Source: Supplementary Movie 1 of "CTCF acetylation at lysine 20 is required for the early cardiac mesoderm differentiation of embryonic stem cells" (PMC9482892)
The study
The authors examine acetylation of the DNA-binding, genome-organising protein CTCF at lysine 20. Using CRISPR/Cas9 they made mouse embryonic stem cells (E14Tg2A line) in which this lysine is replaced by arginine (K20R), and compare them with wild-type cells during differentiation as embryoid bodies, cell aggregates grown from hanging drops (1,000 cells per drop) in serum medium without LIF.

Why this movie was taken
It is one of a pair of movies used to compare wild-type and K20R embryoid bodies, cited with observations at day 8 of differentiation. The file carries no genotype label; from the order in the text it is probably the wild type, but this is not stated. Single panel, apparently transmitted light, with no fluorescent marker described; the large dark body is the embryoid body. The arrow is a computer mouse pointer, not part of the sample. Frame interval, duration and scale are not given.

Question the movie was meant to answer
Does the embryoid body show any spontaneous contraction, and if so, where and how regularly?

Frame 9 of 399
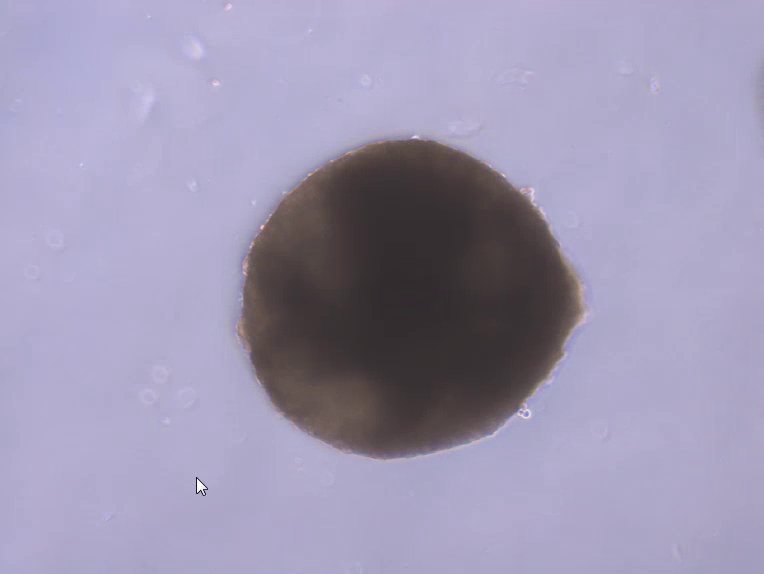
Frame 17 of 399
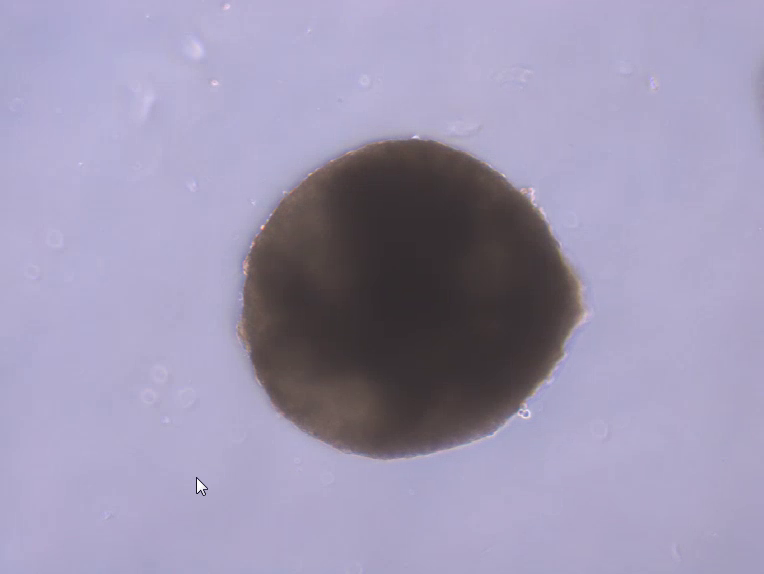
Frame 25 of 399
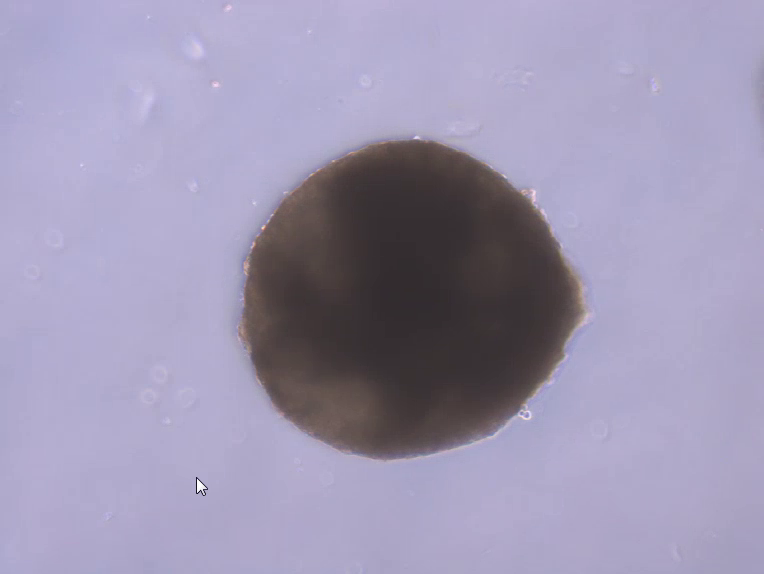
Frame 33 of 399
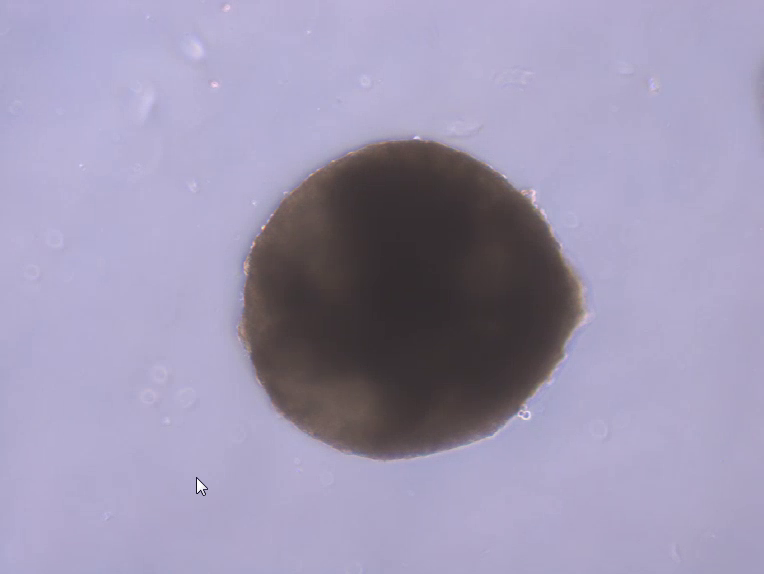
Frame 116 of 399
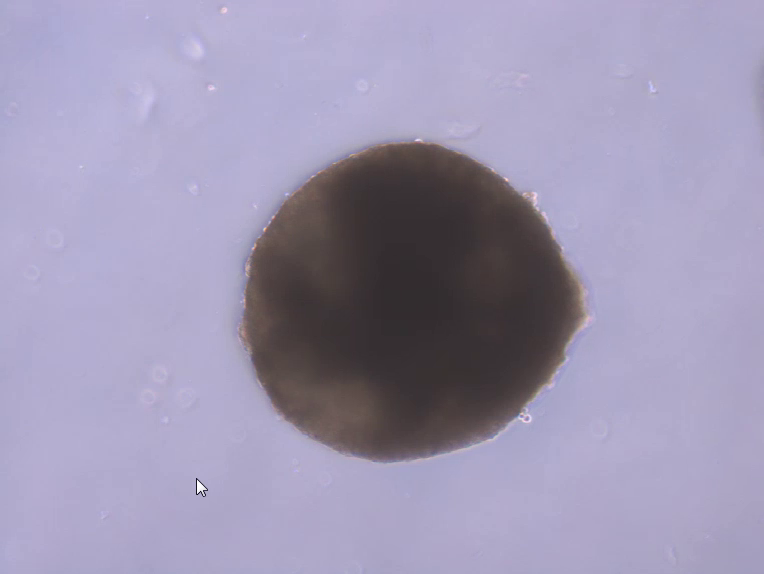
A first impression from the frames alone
One small surface region beats rhythmically and rocks the whole aggregate. Frame-by-frame notes record 13 contractions starting at about frames 4, 35, 69, 97, 130, 163, 197, 230, 264, 297, 331, 364 and 397. Each time the same wall bulges, the same shoulder flattens, and the body rocks by about 0.3% of its length. The deformation is too small to resolve in the contact sheets, and the kymograph line misses the site. A brief stroke, slower return and long rest at a fixed place fit a coupled group of cardiomyocytes (established knowledge for such embryoid bodies). That a single group drives it is inference. It directly answers the question of the movie. The unusual part is how small and local the shape change is relative to the rigid movement of the whole body, so scoring beating by eye could miss such embryoid bodies.

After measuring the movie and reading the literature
One shoulder of an embryoid body beats regularly
In this movie a ball of differentiating mouse stem cells twitches 13 times at an almost constant interval, with the largest visible shape change at one shoulder of its edge in every twitch while the whole ball shifts by about a third of a percent of its width; this is ordinary patchy heart-muscle beating, measured rather than newly discovered.

What cannot be tested here comes first: nothing in this movie identifies the contracting cells, and an opaque silhouette cannot show whether one group drives the body.

The embryoid body beats, and the first reader's description is nearly exact. Tracking its edge to a fraction of a pixel, the distance between left wall and upper-left shoulder jumps 13 times, 13 of 13 at the listed frames; jumps are 1.7-2.3 px against an off-beat maximum of 0.22 px. Two early intervals are short (31 and 28 frames); from frame 97 all nine are 33-34. The background does not share the movement, and coding changes peak every 100 frames, not 33.

Each beat has two parts. The body shifts by 0.79-1.55 px, on average 0.36% of its width. With shift and rotation removed, the shoulder moves inward by 0.56-1.14 px and the wall outward by 0.12-0.56 px, each in 13 of 13 beats; the shoulder carries the largest residual in 13 of 13, even when no site is chosen in advance. Two findings narrow the claim. The blunt peak on the opposite side also dips, by 0.38 px on average in 13 of 13 beats, and becomes the largest residual in some beats when it is left out of the fit. And the local change is nearly as large as the rigid shift, not much smaller.

The best explanation is a region of coupled cardiomyocytes at or near the shoulder. In the onset frame local change is further advanced than the whole-body shift in 11 of 12 beats; the exception is the first beat, which has almost no baseline. This order fits a local driver, but it is sub-frame timing from compressed video. A larger hidden zone, or a second group near the peak, remains possible.

The paired movie, probably the mutant, shows no periodic motion in either of its two bodies; injected 0.2 px beats were detectable in the best sectors, 0.1 px only marginally. This agrees with the paper's lost beating. The areas do not show its claimed size difference, if magnification is equal.

The paper reports beating once per 2-3 s and counts bodies with 'beating clusters', but I found no map of site or amplitude. Beating foci in embryoid bodies are well known, as is the difficulty of seeing them in floating bodies (PMC5347996), and beating areas are already tracked by video. What is left as new is the local and rigid split in one specimen. Whether scoring by eye misses such bodies is untested; the authors scored about 90% of attached wild-type bodies as beating. Interest is low.

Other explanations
(1) A larger or hidden contractile zone (underside or interior) of which the shoulder is the visible margin. For: body opaque; outline shows only in-plane motion; the opposite blunt peak also dips in 13/13 beats, mean 0.38 px. Against: shoulder change is larger in 13/13 and local change precedes the shift in 11/12. About 40%; compatible with cardiac beating. (2) Two or more coupled groups, for example shoulder and peak. For: the peak dip, and the 9/13 and 4/13 results when the peak side is left out of the fit. Against: no earlier onset seen at the far rim. About 20%, overlapping with 1; passive compression of the peak is equally possible. (3) Stage, camera or pointer movement. Against: background does not follow. Under 1%. (4) Video coding artefact. Against: 100-frame coding rhythm, opposite signs at neighbouring edges, absence in movie 2. About 1% for the events; about 20% for the sub-frame lead, which I could not test against uncompressed data. (5) Rigid rocking seen in projection. Against: fits with rotation leave 0.56-1.14 px at the shoulder. But out-of-plane rolling of a non-spherical body is not excluded. About 7%. (6) Non-cardiac contraction. Against: rhythm, brief stroke, cardiac markers in the same cultures. About 2%.

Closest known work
Nearest: PMC5347996 (opened): mouse ES-cell embryoid bodies form beating foci, clusters or islands, scored by eye; says cardiomyogenesis also occurs in floating bodies and that adhesion makes clusters easier to observe, which anticipates the reader's point about missed beating. Differs: no motion map or amplitude. PMC9482892 (source, opened): reports the beating and its period, counts beating clusters; no site or amplitude. PMC8633008 (opened): beating areas of plated mouse embryoid bodies tracked with video markers for frequency, velocity and force; later stage, and the passages read do not separate whole-body shift from local deformation. PMC10643565 (opened): optical flow of gel-embedded human cardiomyocyte clusters from several angles and depths. PMC10418709 (opened): percentages of day-8 mouse bodies beating in suspension, with videos. PMC10339090 (opened): beat frequency of cardiac areas by inspection. Left as new: only the split of one body's beat into local and rigid parts, with amplitudes.

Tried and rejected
Contour fit with the wall-shoulder sector left out beforehand could favour the expected site, so it was repeated with no exclusion, robust weighting and eight rotating exclusions; the shoulder survived but 'the rest is nearly rigid' did not, because the peak dips too. Dense flow with an area-based rigid fit: the dark interior biased flow to zero and the rigid shift was underestimated. A wave travelling round the left rim: explained by the rigid shift lagging the local change, so no conduction wave is claimed. Single-sector onset times were unstable: lower-left lagged in 11/11, but far rim in only 9/11, with two large negative values from jitter; that script also crashed at its control step and was replaced. Peak finding on the left rim alone found 12 events and missed the 13th. Slow drift was set aside as unrelated.

